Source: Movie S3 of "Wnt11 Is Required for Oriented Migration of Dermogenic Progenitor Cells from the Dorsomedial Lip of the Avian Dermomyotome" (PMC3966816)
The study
The authors electroporate plasmids into the dorsomedial lip (DML) of the dermomyotome, a part of the somite that expresses Wnt11, in chicken embryos in the egg. They then follow the labelled cells and test what interfering with Wnt11 does to them.

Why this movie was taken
It is the Wnt11 knock-down case, to be compared with slices electroporated with a control EGFP plasmid. The plasmid carries short hairpin RNA against Wnt11 together with EGFP, so green marks cells that took up the construct; it does not report Wnt11 level. The grey image, apparently transmitted light, shows the tissue. It is one panel: a live transverse slice, 175 µm thick, of an embryo at stage HH20, with filming begun about 24 h after electroporation. Confocal microscope, 10x lens, 37°C; by the methods, one image every 10 min for up to 10 h. No clock, scale bar or labels are seen in the two frames available; the exact duration is not certain.

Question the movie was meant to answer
When Wnt11 is targeted, do the labelled cells change position over the hours of filming, and if so, where do they go?

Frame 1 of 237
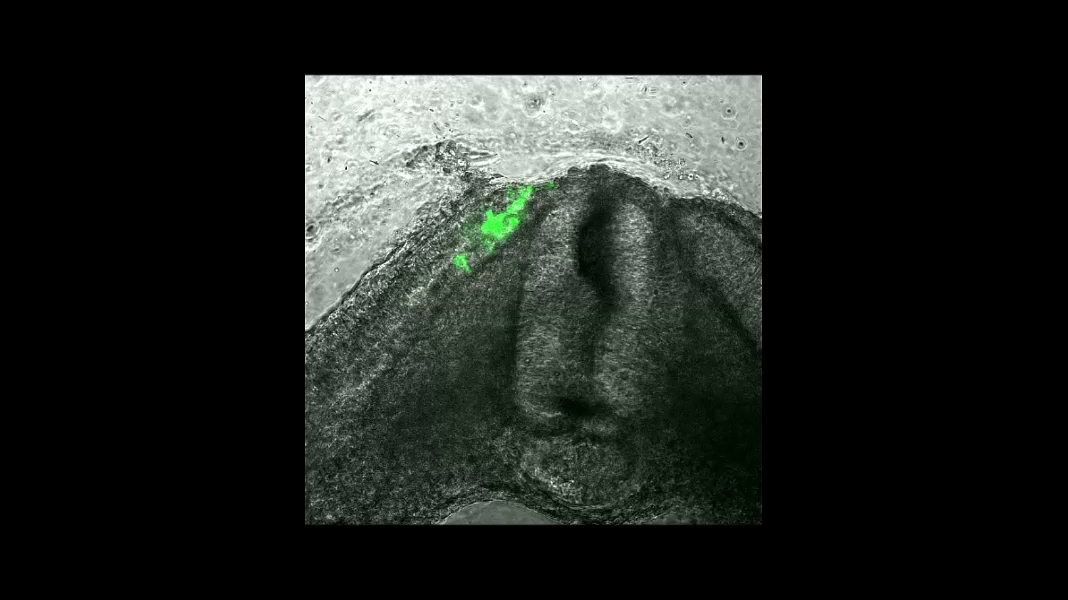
The system is the dorsal trunk of a chick embryo in cross-section: the neural tube with its dark lumen, still broad and wavy dorsally, the rounded notochord beneath it, and somite-derived tissue on either side under the ectoderm. The dermomyotome is the somite's epithelial sheet, and its dorsomedial lip (DML) lies beside the dorsal neural tube. From other work, DML cells detach to extend the myotome dorsomedially (PMC4560570). The central sheet dissociates into dermis and muscle progenitors, and DML cells can also yield migratory dermal precursors when treated with Wnt11 (PMC4730126). Wnt11, a secreted ligand that often acts through non-canonical pathways controlling cell polarity and movement, is made here. The experiment asks whether DML cells can still relocate, and in which direction, when Wnt11 is targeted.

At the start, EGFP marks construct-bearing cells on one side only, in an oblique band from beside the dorsal neural tube down along the dermomyotome. Most form a dense cluster; a smaller group sits further ventrolaterally, and a thin labelled extension reaches medially under the ectoderm. Some cells may therefore have left the lip during the 24 h since electroporation, or the plasmid may simply have entered a broader region. One frame cannot show movement, or how far Wnt11 has fallen.

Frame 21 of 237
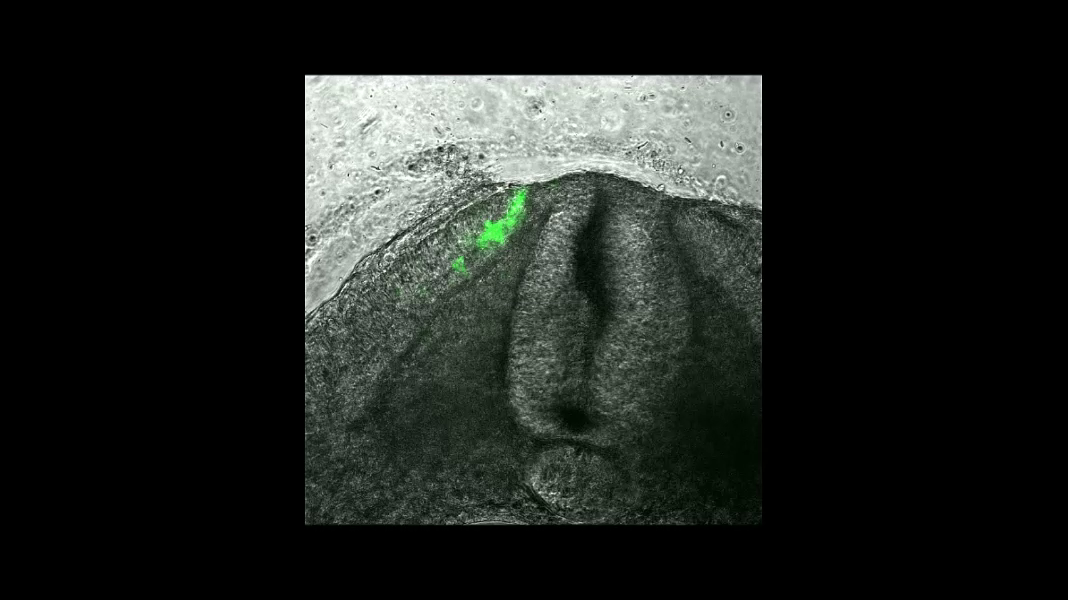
The construct-bearing cells largely hold their positions: the dense cluster stays at the dorsomedial end of the somite, and the smaller group keeps its place ventrolateral to it. The cluster's part nearest the ectoderm becomes a narrower, more continuous strip, perhaps because cells are packing together. The tip of the faint medial extension edges slightly further over the neural tube's shoulder at first, then stops and dims to a trace. One or a few cells may have advanced briefly before leaving focus, but the main group sends none after them. That fits impaired dermal spreading, but it is too early to tell from this slice alone.

The somite and neural tube borders sharpen as the slice changes shape: the flank bulges dorsally while the neural tube and notochord sink. The fading extension, the narrower strip and new dim signal further ventrolaterally may therefore not be real cell movement. The radially striped layer now visible under the ectoderm is probably the dermomyotome's columnar epithelium. Much of the label lies toward its deep side, so some cells may already be entering the myotome.

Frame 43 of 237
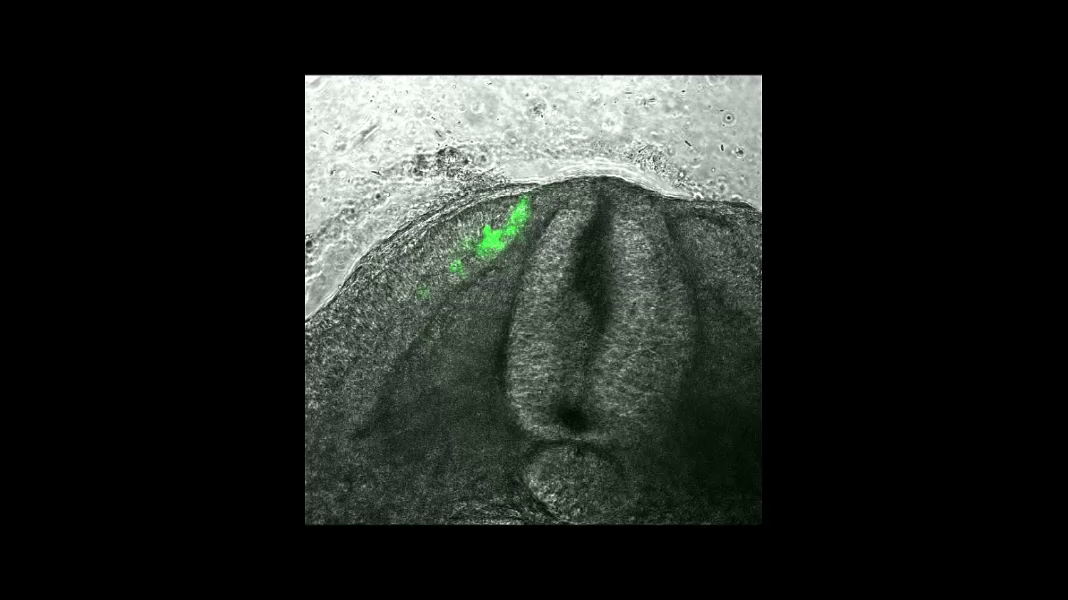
The Wnt11-targeted cells still keep their places in the somite. The dense cluster, the smaller group beside it and the dim ventrolateral patch stay in the same order and at nearly the same spacing, with no labelled cells advancing over the neural tube. The patch persists and is slightly clearer, so it is probably a real group of construct-bearing cells rather than the focus effect I had allowed for.

The label shifts slightly ventrally, but the overlying dorsal surface sinks by a similar amount, so the tissue is probably flattening and carrying the cells with it. I would not call this migration.

The strip nearest the ectoderm becomes patchier and less uniformly bright, which weakens my suggestion that its cells were packing together. They may be loosening or changing shape, or leaving the focal plane. Faint signal also reaches into the columnar epithelium beside the cluster, suggesting that some labelled cells remain epithelial. None visibly moves deeper into the myotome.

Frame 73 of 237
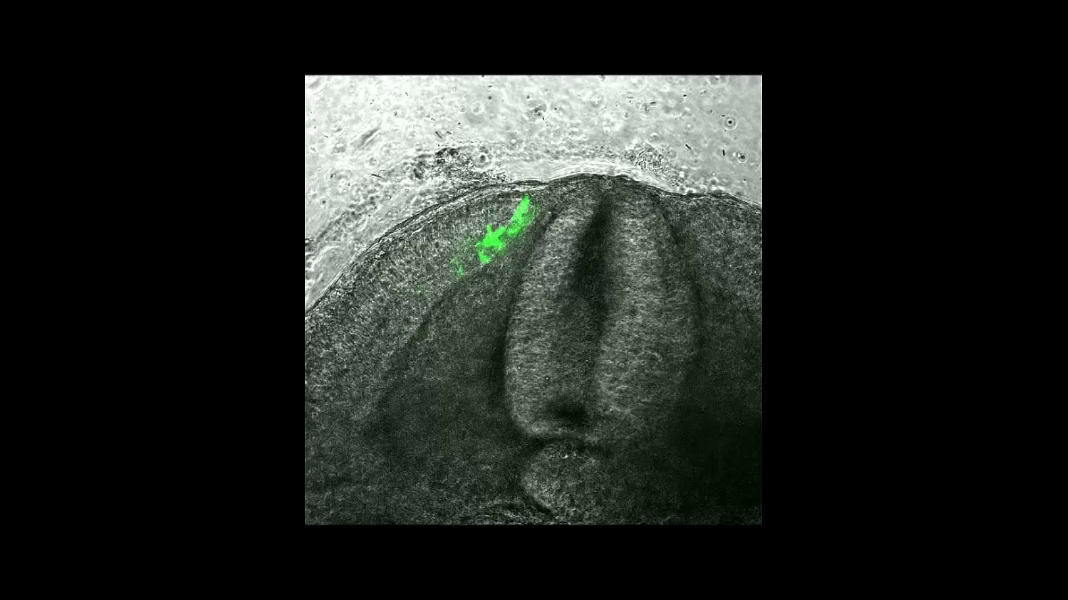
The Wnt11-targeted cells remain at the dorsomedial end of the somite but change arrangement locally. The dense cluster goes from a compact mass to a lobed one, with a short extension along its deep, ventrolateral edge. Its cells are probably changing shape or shuffling against one another, and a small shift toward the myotome is possible, but individual cells cannot be resolved. None crosses toward the midline over the neural tube.

The strip nearest the ectoderm becomes continuous and bright again, so its earlier patchiness was not the start of lasting loosening.

The two outlying groups fade progressively without moving closer to the cluster, the ventrolateral one almost to nothing. Because the cluster stays bright, bleaching alone is a weak explanation, though saturation could hide some loss there. These cells may be leaving the focal plane, losing EGFP or dying. The flank surface also rises slightly, partly reversing the sinking I had attributed to flattening.

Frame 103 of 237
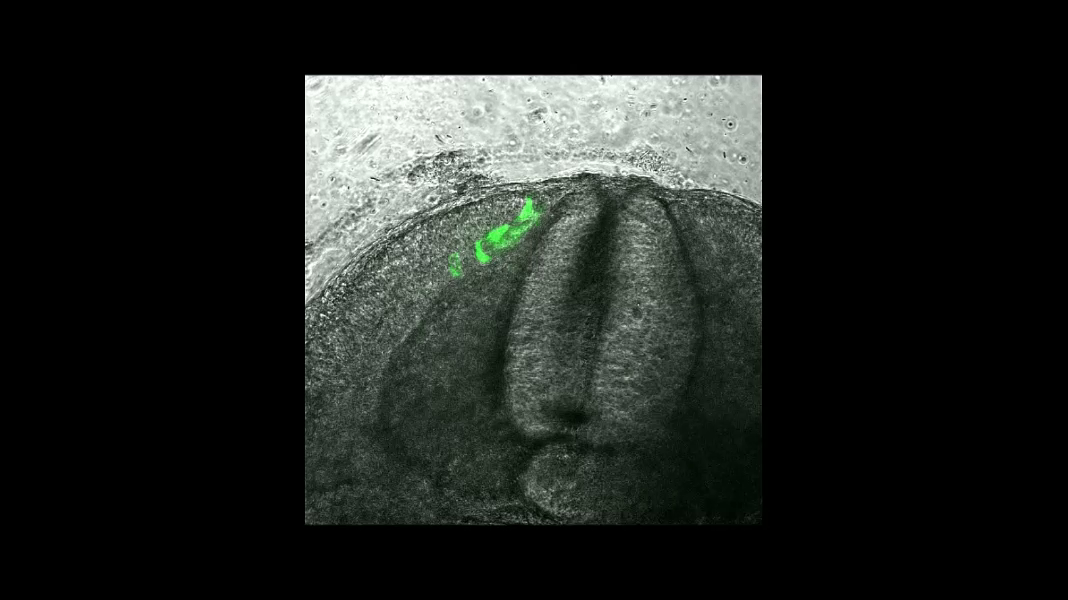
The Wnt11-targeted cells rearrange within their group but still do not leave the dorsomedial somite. The short spur that pointed from the cluster into the columnar epithelium is drawn in over the first half of the interval, while the deep, ventrolateral end becomes a smooth, curved bar. Signal along the side facing the neural tube gradually joins the cluster to the strip nearest the ectoderm. Cells are probably retracting protrusions and changing shape or sliding past neighbours, so they remain motile without making net progress, although a shifting focal plane could add to this. Both ends of the labelled band stay nearly in place, and none of it crosses over the neural tube.

The smaller group brightens again late in the interval without moving, so my suggestion that its cells were dying or losing EGFP now looks unlikely; a change of focal plane fits better. The ventrolateral patch disappears, and its fate remains unknown.

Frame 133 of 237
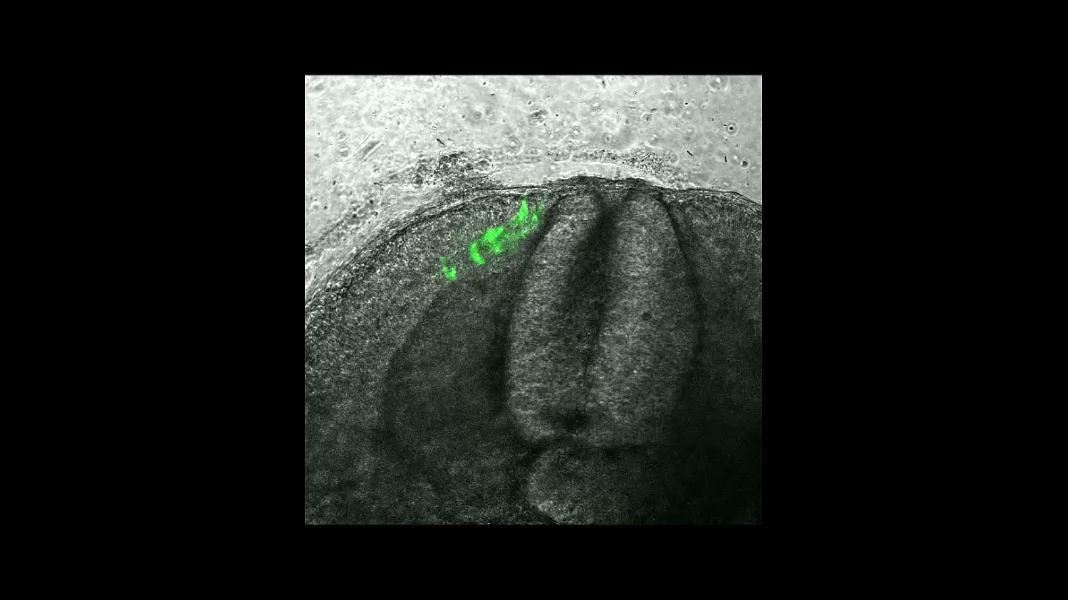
The Wnt11-targeted cells loosen into separate subgroups but stay within the dorsomedial somite. The strip nearest the ectoderm narrows and, about midway through the interval, a fainter second strand becomes distinct on its neural tube side. The bridge that had joined strip and cluster thins, so that join did not last. The curved bar at the cluster's ventrolateral end also stands apart more clearly. Labelled cells are probably changing shape or mixing with unlabelled neighbours, though some may be leaving the focal plane.

The smaller group brightens at its deep end and then opens into a V, suggesting at least two elongated cells drawing apart at their outer ends. The smaller group shifts slightly ventrolaterally and the cluster slightly laterally. The neural tube and notochord sink by about as much as the smaller group does, and the dermomyotome and flank drift laterally too. Slice deformation therefore explains most of this shift, with little left for active movement.

No labelled cells advance over the neural tube, which still fits impaired dermal spreading.

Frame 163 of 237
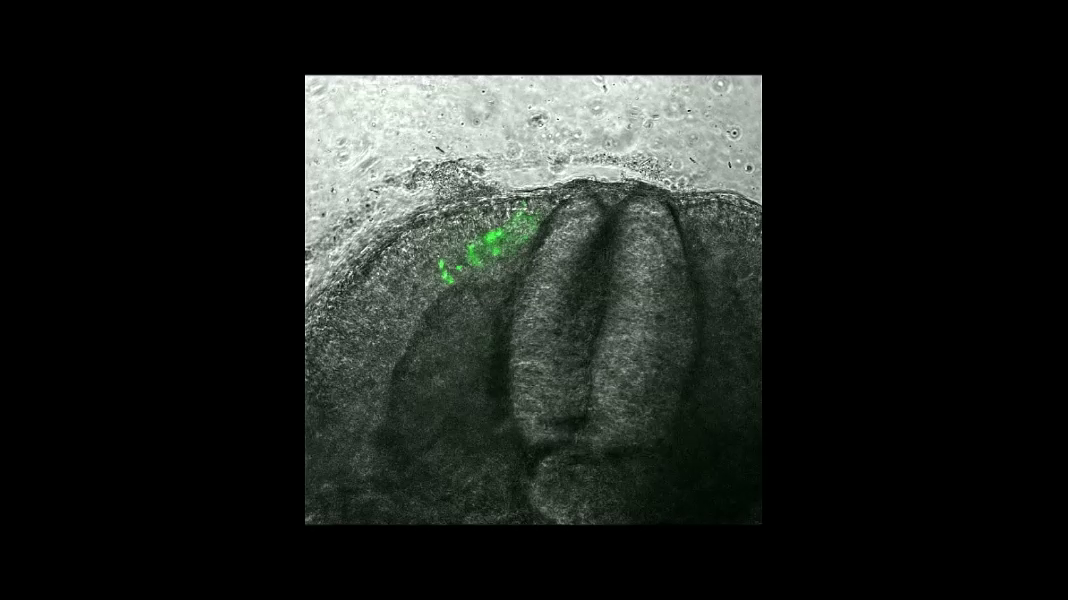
The Wnt11-targeted cells still do not spread toward the midline, and those nearest the ectoderm fade from view while the rest hold their place. The strip there shortens and loses about half its signal, then nearly vanishes at the end of the interval, leaving diffuse, speckled label beside the neural tube. The cluster and its curved bar also dim and blur, but they keep their order and position. The smaller group stays as bright as before, so bleaching across the whole slice is a weak explanation. The strip's cells may be moving deeper in the slice or losing EGFP, or a slow tilt or focus shift may be taking the dorsal part out of plane. No matching signal appears over the neural tube, so the strip's loss is not evidence of dermal migration.

The smaller group loses one arm of its V and becomes a narrow line roughly parallel to the columnar cells, then separates into two pieces. A small spot appears between it and the cluster, perhaps a cell entering focus or a fragment. The group itself barely moves, which argues against collective migration.

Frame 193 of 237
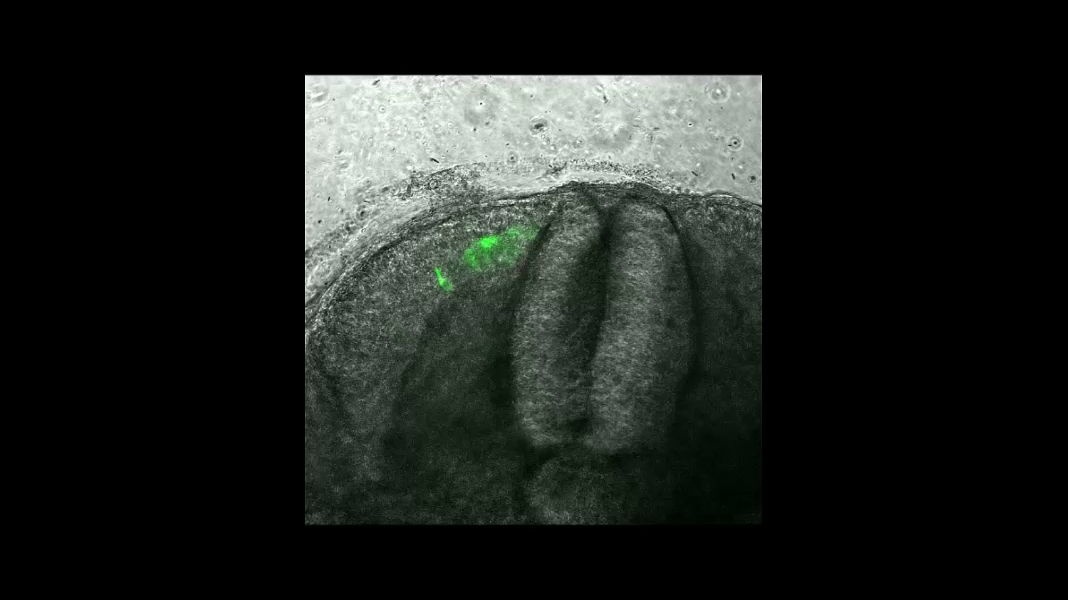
The Wnt11-targeted cells stay together in the dorsomedial somite, but their dorsal edge draws away from the ectoderm. The strip nearest the ectoderm disappears early, while a dim labelled band persists beside the neural tube and joins the cluster, which gradually becomes a smoother mass around one bright core. The label's upper edge recedes from the ectoderm several times further than the dorsal surface sinks. Cells there may have withdrawn or moved deeper, but the columnar striping also blurs late, so a focal shift could produce part of this. No labelled cells advance over the neural tube.

The smaller group's two pieces rejoin by mid-interval as a slender process pointing toward the ectoderm from a broader deep end. This looks more like one elongated cell, or a few aligned cells, than cells separating for good. The shape fits a columnar cell still in the epithelium, or one whose body is moving toward the myotome. Its slight ventral shift roughly matches the sinking tissue, so it is probably carried. The small spot beside it drifts from the cluster's side toward the smaller group as it fades. It could be a single cell or a fragment crossing the gap, but its identity is unresolved.

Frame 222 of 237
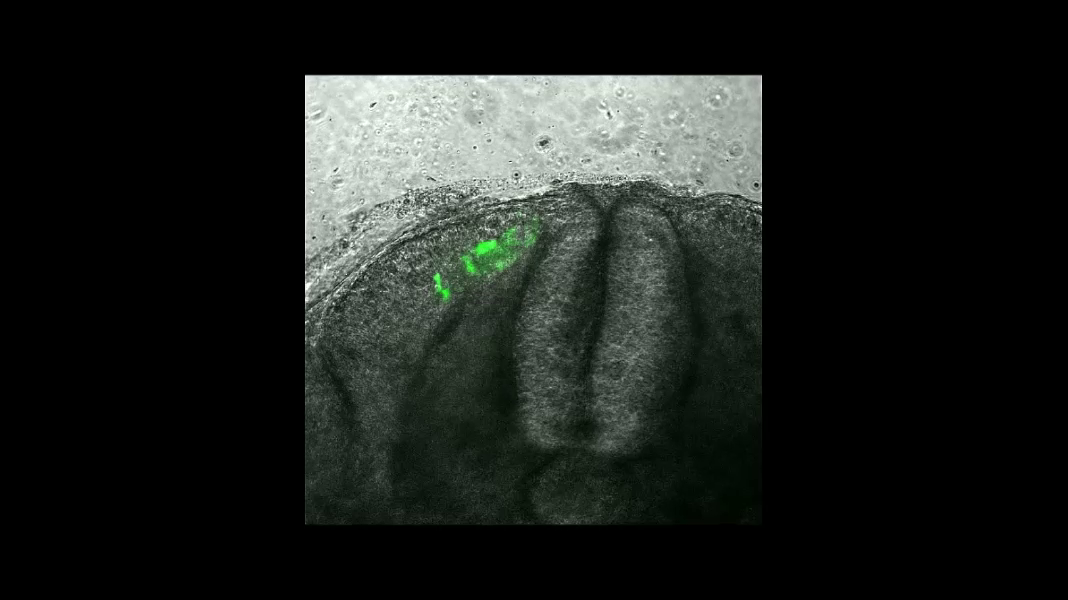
The Wnt11-targeted cells remain a coherent group in the dorsomedial somite. Their label brightens by about two-fifths within the first two new images, just as the columnar striping sharpens, so much of the earlier dimming was probably focus rather than lost cells or EGFP. The curved bar at the cluster's ventrolateral end separates again from the bright core at the same time and stays distinct, so the smooth mass I described was probably partly a focus effect rather than cells merging. Beside the neural tube, dim label resolves into spots and then, by mid-interval, into slender strands toward the ectoderm, which later fade. Cells there may be elongating or extending processes, or passing through focus. These strands carry only a small part of the signal the strip once had, so most of the strip does not return with the refocused cluster. Its cells may have shifted deeper or out of plane for good. No label continues over the neural tube.

The smaller group brightens steadily and becomes a short chain with bright ends and a thin middle, so it may be two or more aligned cells or one elongated cell. Its small ventral shift, like the core's, roughly follows the sinking flank surface. The clearer striped layer lies mainly superficial to the label, making a position at the epithelium's deep edge or in the myotome more likely, though entry is not seen.

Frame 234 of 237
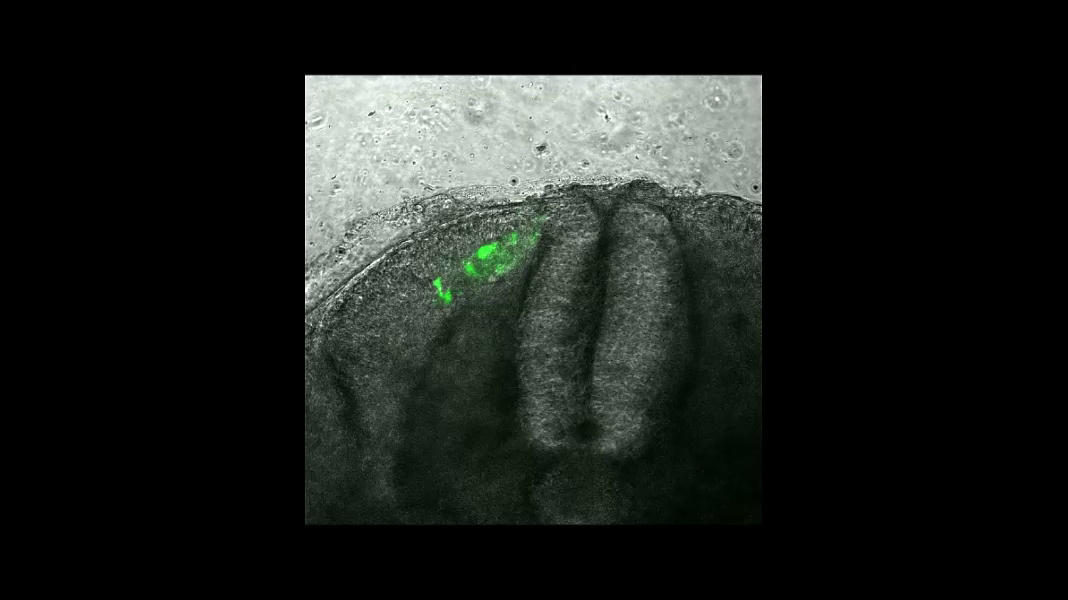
The Wnt11-targeted cells end as a coherent group in the dorsomedial somite, but without the strip that touched the ectoderm at the start. The bright core becomes slightly rounder and the curved bar blunter, with dim label still linking them, so cells are at most changing shape locally. The core, bar and smaller group all shift slightly ventrally with the sinking flank, so the tissue probably carries them. Faint label still reaches the neural tube's dorsolateral edge, but no labelled cells continue over it.

The smaller group's thin middle stays continuous between its two bright ends, which favours one elongated cell or two in contact. It shows no clear entry into the myotome.

Across the movie, labelled cells remain active locally but make no clear progress into the subectodermal space. In the study's two control slices, label stays against the ectoderm and its area at least doubles, and in one it advances over the neural tube's shoulder; here the labelled area does not grow. This fits a need for Wnt11 in directed dermal migration. Knock-down strength is unseen, and unlabelled neighbours could still secrete Wnt11.

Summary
In the chick trunk, the dorsomedial lip (DML) of the dermomyotome supplies cells to the myotome (PMC4560570) and can yield migratory dermal precursors in response to Wnt11 (PMC4730126). Here, cells carrying the Wnt11 hairpin and EGFP stay in the dorsomedial somite for the whole movie. Times are frame numbers; the file holds 65 distinct images, so about 10 h if one was taken every 10 min. At frame 1 they form a band touching the ectoderm beside the dorsal neural tube, with a smaller ventrolateral group and a thin medial extension that edges medially, then dims almost away by frame 21. Through frames 43–133 the cluster changes from compact to lobed and then to subgroups, probably by cell shape change and local shuffling. The strip nearest the ectoderm fades steadily after frame 133 and has vanished by 193. The cluster's label, also dimmed, recovers at 197–201 as the tissue sharpens, so focus explains much of its dimming. The strip returns only as faint, brief strands. By frame 234 a bright core and smaller group remain. The cells are locally active without clear directed migration.

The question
Largely answered for this slice. The labelled cells change position only slightly, and mostly together with the tissue. The core and smaller group shift ventrally, but the neural tube and notochord shift by about as much, so the cells hardly move ventrally within the embryo. The smaller group's lateral shift is largely shared by the flank. The cells' order is kept and their spacing widens only slightly. The one change relative to the tissue is that the label's upper edge ends below the ectoderm by somewhat under a tenth of the neural tube's height, partly perhaps through focus. None of the main group advances over the neural tube, and none clearly enters the myotome. In the two control slices (Movies S1 and S2) the labelled area at least doubles against the ectoderm. In S2 the label also advances over the neural tube's shoulder, while in S1 only faint separate spots appear nearer the midline. The dominant-negative Wnt11 slice (S4) shows no medial advance either. This supports a need for Wnt11 in dermal precursor movement but does not prove it: these are single slices, knock-down strength is unseen, and one focal plane cannot follow cells moving along the body axis. The medial extension seen only early could be cells that left focus.

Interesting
1. The smaller group goes from a V (frame 133) to a slender process with a broad deep end (193), then to two bright ends joined by a thin middle (234), staying roughly parallel to the columnar epithelium. It may be one cell elongating or a pair of cells dividing or separating. Low confidence; membrane and nuclear labels in z-stacks would tell.

2. By frame 234 much of the label lies deep to the striped epithelium, and the strip near the ectoderm has not returned. Targeted cells may be held at the epithelium's deep edge or diverted to the myotome; the authors' caption for S4 says that movement to the myotome is not affected by dominant-negative Wnt11. Low to moderate confidence, since they started near there; stain for Pax3, laminin and myosin, with control and Wnt11 rescue.

3. The neural tube's lumen changes from broad and wavy to a narrow slit, while the cleft between its dorsal halves becomes clearer (frames 1–234). The slice may be relaxing after cutting, which would also move the somite. Moderate confidence that the outline changes, low on cause because focus shifts; track unlabelled landmarks in three dimensions in control and targeted slices.

